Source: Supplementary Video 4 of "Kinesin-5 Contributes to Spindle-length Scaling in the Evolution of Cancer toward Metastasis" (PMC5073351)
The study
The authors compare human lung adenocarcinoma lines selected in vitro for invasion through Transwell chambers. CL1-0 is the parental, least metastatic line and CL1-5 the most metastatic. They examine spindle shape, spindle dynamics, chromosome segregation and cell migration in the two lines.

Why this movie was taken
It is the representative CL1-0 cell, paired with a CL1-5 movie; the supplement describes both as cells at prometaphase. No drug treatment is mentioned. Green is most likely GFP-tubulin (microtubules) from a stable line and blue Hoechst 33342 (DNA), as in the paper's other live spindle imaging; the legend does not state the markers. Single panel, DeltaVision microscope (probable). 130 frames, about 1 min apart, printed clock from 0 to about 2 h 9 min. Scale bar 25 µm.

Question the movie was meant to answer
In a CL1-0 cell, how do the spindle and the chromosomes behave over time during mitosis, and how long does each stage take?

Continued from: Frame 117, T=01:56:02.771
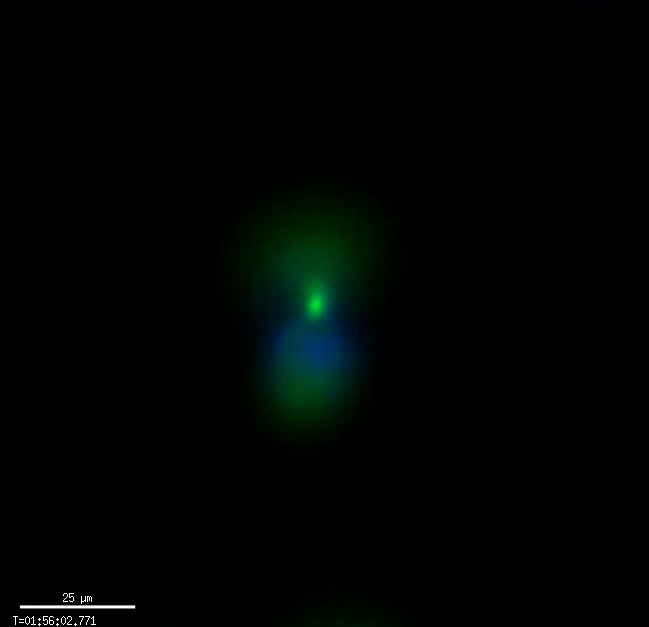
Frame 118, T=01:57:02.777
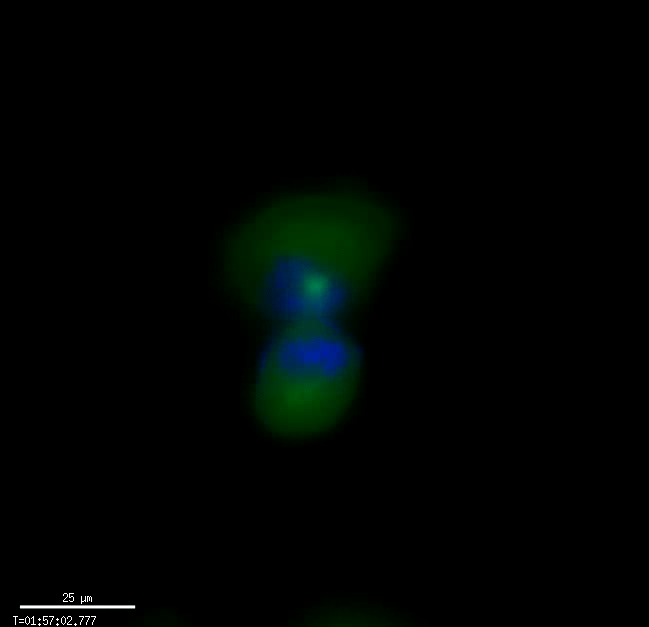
The two daughters are in late telophase, about 29 min after anaphase onset, with compact chromosome masses and a narrow waist between them. An abrupt refocus restores their Hoechst signal but takes the midbody-like bundle out of sharp view, so the loss of bright tubulin is not evidence of disassembly or abscission.

The lower DNA is still a dense, uneven band about 15 µm wide, without a smooth nuclear outline, confirming that its earlier rounder look was largely blur. The upper DNA is fainter and broader, and it continues across a soft tubulin focus rather than bending round it. The two probably overlap in depth. This focus lies about 4 µm farther into the upper daughter than the bundle did, so it could be a centrosome or the bundle blurred and shifted by tilt.

The DNA sets now lie about 14 µm apart rather than 20. They may have drifted back toward the waist while blurred, but tilt could also shorten the distance. The upper daughter's broader, lopsided outline may mark the start of respreading, although the refocus exaggerates it. A faint oblique Hoechst strand follows the edge of the neck like the rim signal elsewhere, so it is not convincing as a DNA bridge.

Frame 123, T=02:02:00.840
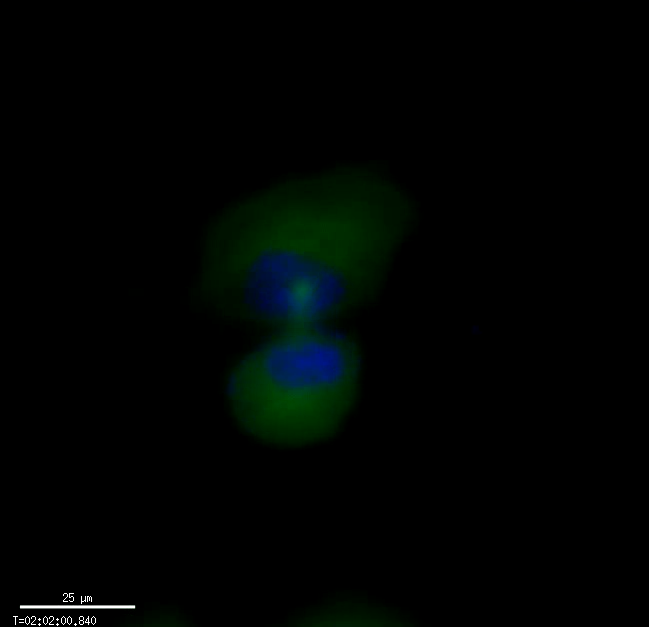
The two daughters begin to respread and rebuild interphase-like nuclei, about 34 min after anaphase onset. The upper daughter broadens from about 38 to 48 µm and the lower from 24 to 29 µm, mostly between 118 and 120 min. This fits loss of mitotic cortical tension and renewed adhesion as Cdk1 activity falls, though a focus change near 119 min may exaggerate the step. The nuclei are carried apart from about 14 to 17 µm, reversing the shorter distance seen at refocus.

The lower DNA thickens from about 8 to 10 µm and its uneven band becomes a smoother oval, changing further after that step. Both DNA masses stay dark for tubulin, so chromatin is probably decondensing inside a re-forming envelope, which is not labelled. The upper DNA widens to about 20 µm and continues under or over the tubulin focus, dimming there only slightly, so it is not clearly indented.

That focus dims abruptly at 119 min, then appears as a streak running into the thinning neck. This favours a defocused midbody bundle over a centrosome. Tubulin still spans the neck, so the daughters probably remain connected and abscission is not evident.

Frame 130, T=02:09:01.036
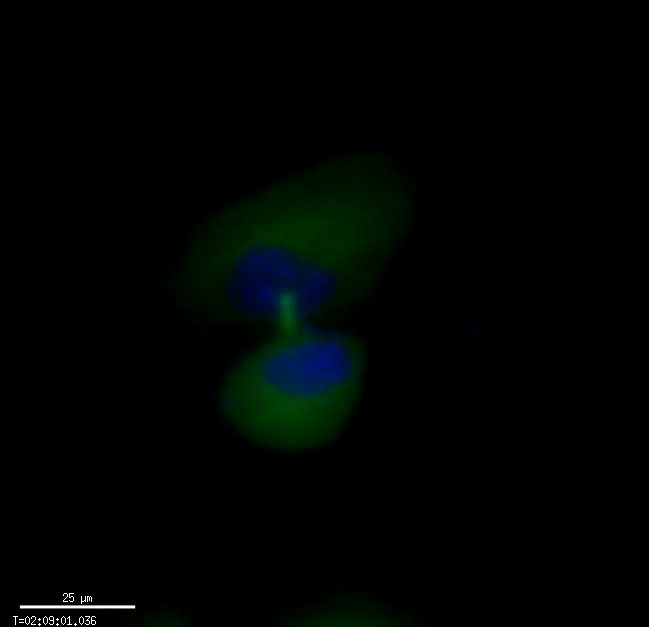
The two daughters keep enlarging interphase-like nuclei and spreading slightly, while a microtubule bundle still joins them 41 min after anaphase onset. The lower nucleus swells steadily, its outline growing by about a quarter, while the upper grows only slightly and its Hoechst signal fades. This fits chromatin decondensing as nuclear import resumes, though neither import nor the envelope is labelled. The two nuclei carry similar total Hoechst signal, so the larger, dimmer upper one is probably flatter rather than richer in DNA.

The nuclei move a further 2 to 3 µm apart and the neck thins to about 10 µm. Its streak sharpens into a rod about 9 µm long and 3 to 4 µm wide, probably as outer microtubules disassemble and the bridge returns to focus. This strengthens its identification as the midbody bundle. No break appears, so abscission lies beyond the movie. A thin Hoechst strand persists along the neck's edge beside the rod, somewhat brighter than the rim elsewhere, so a DNA bridge is unlikely but not excluded.

Overall, envelope breakdown to anaphase took about 84 min. Stray DNA remained in view until about 77 min on the clock, so clean alignment preceded anaphase by only about 10 min. Chromosomes then separated into two main sets without an obvious persistent laggard.

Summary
This CL1-0 cell builds a bipolar spindle, aligns its chromosomes slowly and divides into two daughters still joined at the end. The nuclear envelope breaks down at about 4 min, when probable GFP-tubulin enters the nuclear space. Two asters on one side of the nucleus gather the chromosomes by 12 min and become a barrel-shaped spindle by 19–20 min, ringed by chromosomes. Congression gives a main band near 41–44 min, but a small DNA mass is visible beside the upper pole from 45 to about 64 min and other DNA hangs off one end of the band until about 77 min. A narrow plate without stray DNA is seen only from then to 83 min. The spindle meanwhile keeps a length near 14 µm while wandering off-centre, probably under cortical pulling. Anaphase starts at about 88 min, presumably after checkpoint release: chromosomes separate quickly until 94 min, pause, then separate more slowly to about 109 min. A central spindle forms, the furrow ingresses from about 105 min and compresses it into a midbody-like bundle by 114–116 min. Daughters respread from about 118 min and nuclei re-form and swell until 129 min, without visible abscission.

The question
The movie answers this partly, and clearly only for the main transitions. Envelope breakdown (4–6 min) to anaphase onset (87–88 min) takes about 84 min. Most of that is prometaphase: the main band forms after about 37 min, but stray DNA stays in view until about 73 min after breakdown, leaving about 10 min of clean alignment. Anaphase lasts about 20 min, overlapping with furrowing, and the last 20 min cover late telophase and nuclear reassembly. The frames from 45 to 63 min show the polar DNA best; 90 min shows two DNA sets without an obvious persistent laggard. Metaphase duration is uncertain because the polar DNA came into view with a focus change, and kinetochores are unresolved. Focus loss near 112–116 min limits exclusion of fine bridges. Abscission is not captured. One cell cannot establish CL1-0 timing or a difference from CL1-5, whose movie also begins before envelope breakdown.

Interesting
First, the metaphase-like spindle comes within about 5 µm of the cortex, yet the midzone re-centres in anaphase. Both cell ends extend about equally while the spindle moves back about 3.5 µm, so movement of the spindle within the cell accounts for most of it. Displacement is well supported; cortical dynein as the cause is a guess. Imaging cortical NuMA and dynein while depleting them acutely, or inhibiting myosin, would test it.

Second, both centrosomes lie on one side of the nucleus, about 10–12 µm apart, at envelope breakdown and separate little by 12 min, and this cell later shows polar chromosomes. Late centrosome separation is common in tumour lines and raises attachment errors (PMC9101661). In the single CL1-5 cell the centrosomes flank the nucleus. I am moderately sure of the geometry, with depth unmeasured, and unsure of the link. Three-dimensional imaging of many cells of both lines with centrosome, kinetochore and Mad1 or Mad2 markers could relate initial separation to polar chromosomes and delay.

Third, the daughters look unequal: the upper cell and nucleus cover more area, yet the two nuclei carry similar total Hoechst signal. The upper daughter is probably flatter or spreads sooner, rather than having more DNA. The bundle appears to overlap the upper nucleus, without clearly indenting it. Confidence is low to moderate, because focus differs between the two. Volume imaging with membrane and lamin markers would test this.

